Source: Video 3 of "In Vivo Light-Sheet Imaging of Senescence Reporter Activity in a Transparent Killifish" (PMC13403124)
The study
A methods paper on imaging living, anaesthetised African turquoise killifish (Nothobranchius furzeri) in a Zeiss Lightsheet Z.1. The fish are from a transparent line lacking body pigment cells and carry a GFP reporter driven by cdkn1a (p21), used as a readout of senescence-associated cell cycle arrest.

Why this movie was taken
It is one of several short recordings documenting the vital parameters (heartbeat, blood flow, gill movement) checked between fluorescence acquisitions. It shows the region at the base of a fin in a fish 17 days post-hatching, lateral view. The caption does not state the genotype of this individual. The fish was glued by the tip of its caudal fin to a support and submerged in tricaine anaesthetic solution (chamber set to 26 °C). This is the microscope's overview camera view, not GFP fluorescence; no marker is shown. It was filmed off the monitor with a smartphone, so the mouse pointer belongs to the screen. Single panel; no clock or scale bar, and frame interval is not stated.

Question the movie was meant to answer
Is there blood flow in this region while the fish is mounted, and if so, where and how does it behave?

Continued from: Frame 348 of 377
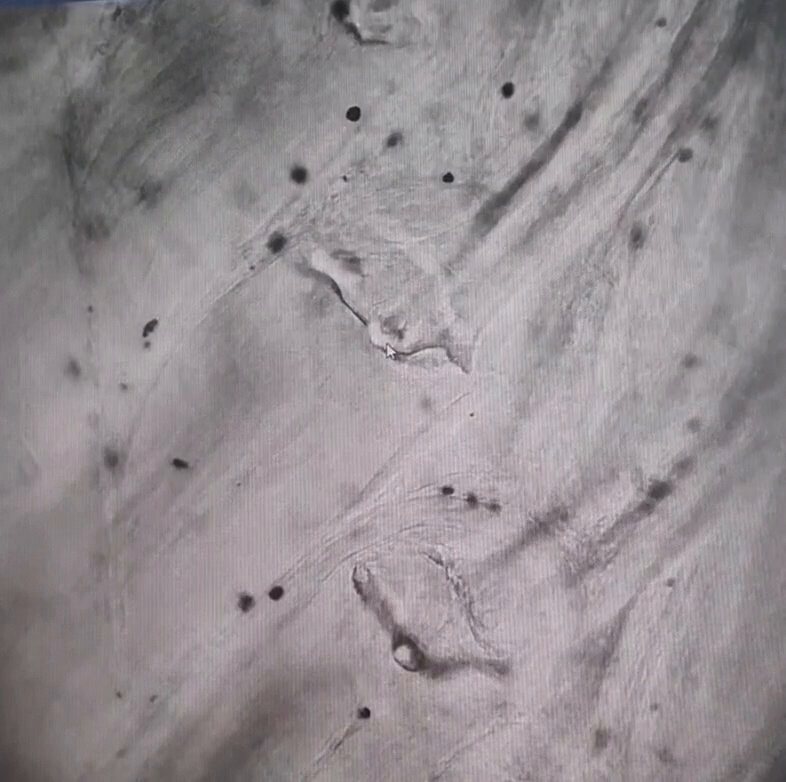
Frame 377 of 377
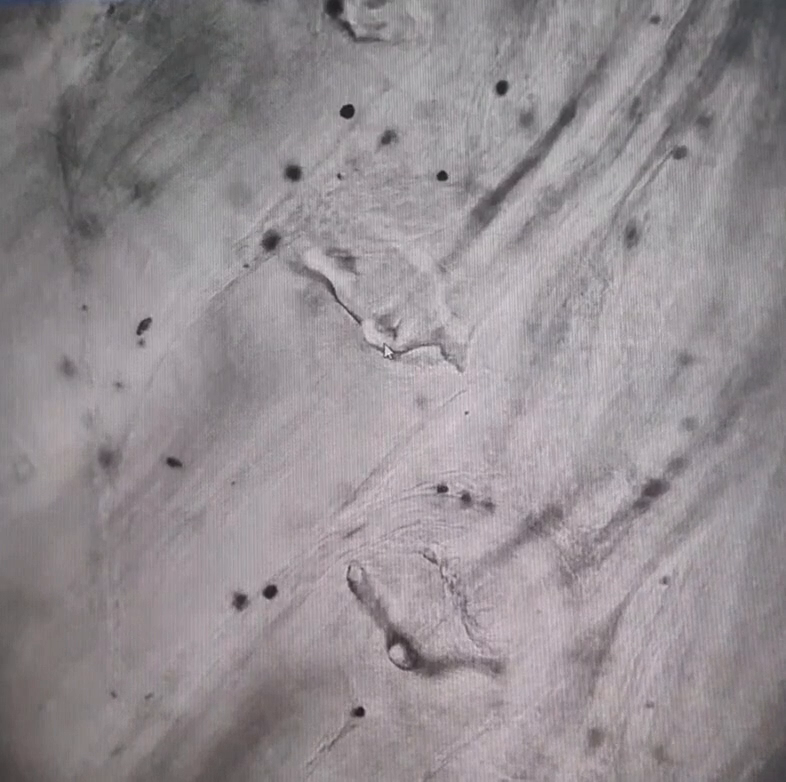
The fin base ends the recording intact, mechanically quiet and perfused. Cells still cross over the lower outline toward the row of three dark bodies, while the slower lane on the outer side of the arch and the thin vessel below carry blood the opposite way. Grain in the side branch beyond the row again moves quickly toward the upper outline. The network keeps the routes and directions it has shown so far, so mounting and anaesthesia have not visibly stopped flow during this recording.

The dark fleck between the arching contours keeps its place as cells pass, so it is a fixed structure in or over the vessel. The strip beside the upper outline's outer end ends as it began, textured but without travelling grain. The grainy patch between the supports still turns over quickly.

The tissue creeps on as a unit, farther than the pointer, and no ray twitches, consistent with tricaine. Absolute speed cannot be given without a frame interval and scale, and no regular heartbeat can be read from the flow.

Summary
In teleosts generally, the heart drives nucleated red cells through fin arteries and veins, while supports and small muscles carry and move the rays. With no clock or known frame interval, times are frame numbers. The fin base stayed intact and quiet from frame 1 to 377: no ray twitched, consistent with tricaine, although depth of anaesthesia cannot be judged here. Blood cells streamed through it over the same period. A main vessel arched over the outer end of the lower outline, passed the row of three dark bodies and turned down the outline's far side. A slower lane along the outer side of the arch, and a thin vessel below the outline, ran the opposite way. Further streams ran in both directions beside the broad dark band, over the upper outline, and from the far supports toward the lower outline. Routes and directions persisted; only cell spacing and, modestly, pace varied. The tissue moved as a unit, partly because the phone moved and partly with the fish or stage, and this drift changed direction more than once. The dark bodies and the fleck inside the arch kept their places, so they are not circulating cells.

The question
Yes, there is blood flow in this region while the fish is mounted. It is clearest in the vessel arching around the lower outline, where clumps can be followed for tens of frames (for example about frames 203–215 and 210–258), and in the thin vessel below it. Cells in the arch advance about one dark-body width every four to five frames; the slow lanes take roughly ten or more. Neighbouring vessels flow in opposite directions, as supply and return vessels would, but artery and vein cannot be assigned because the side leading to the body is not identified. Flow is one-way, with no lasting stop or reversal. No regular pulse can be read, which does not exclude one. The grainy patch between the supports probably carries faster cells toward the broad dark band. The strip beside the upper outline's outer end shows no travelling cells, and its changing grain is explained by screen flicker and compression. The movie gives no absolute speed, and perfusion here does not measure heart rate.

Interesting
1. Dark bodies lie fixed beside or over flowing vessels: a pair and a row of three along the arch, and one where the thin vessel becomes visible (frames 1–377). They could be residual pigment cells, pigment-laden macrophages near vessels, or adhered debris that happens to lie there. The published transparent killifish line lacks three genes needed for pigment cells (PMC10010688), but this individual's genotype is not stated. I am confident that they do not flow, but unsure of their identity or of a real link with vessels. Washing, re-imaging, and staining for melanin, macrophages and endothelium would test this.

2. A stream crosses over both angular outlines, strongly at the lower and faintly at the upper, and a third outline is partly visible. This could be one vessel loop per fin support, or a coincidence of overlapping depths; confidence is moderate to low. Alizarin red with an endothelial reporter in three dimensions would test it.

3. The main stream slows to about half its pace where it turns down the far side of the lower outline, near an apparent side branch (clearest from about frame 119). Blood dividing between branches, a wider vessel, or a path tilted in depth could explain this; confidence is low. Optical sectioning of labelled red cells at a known frame rate would separate these.

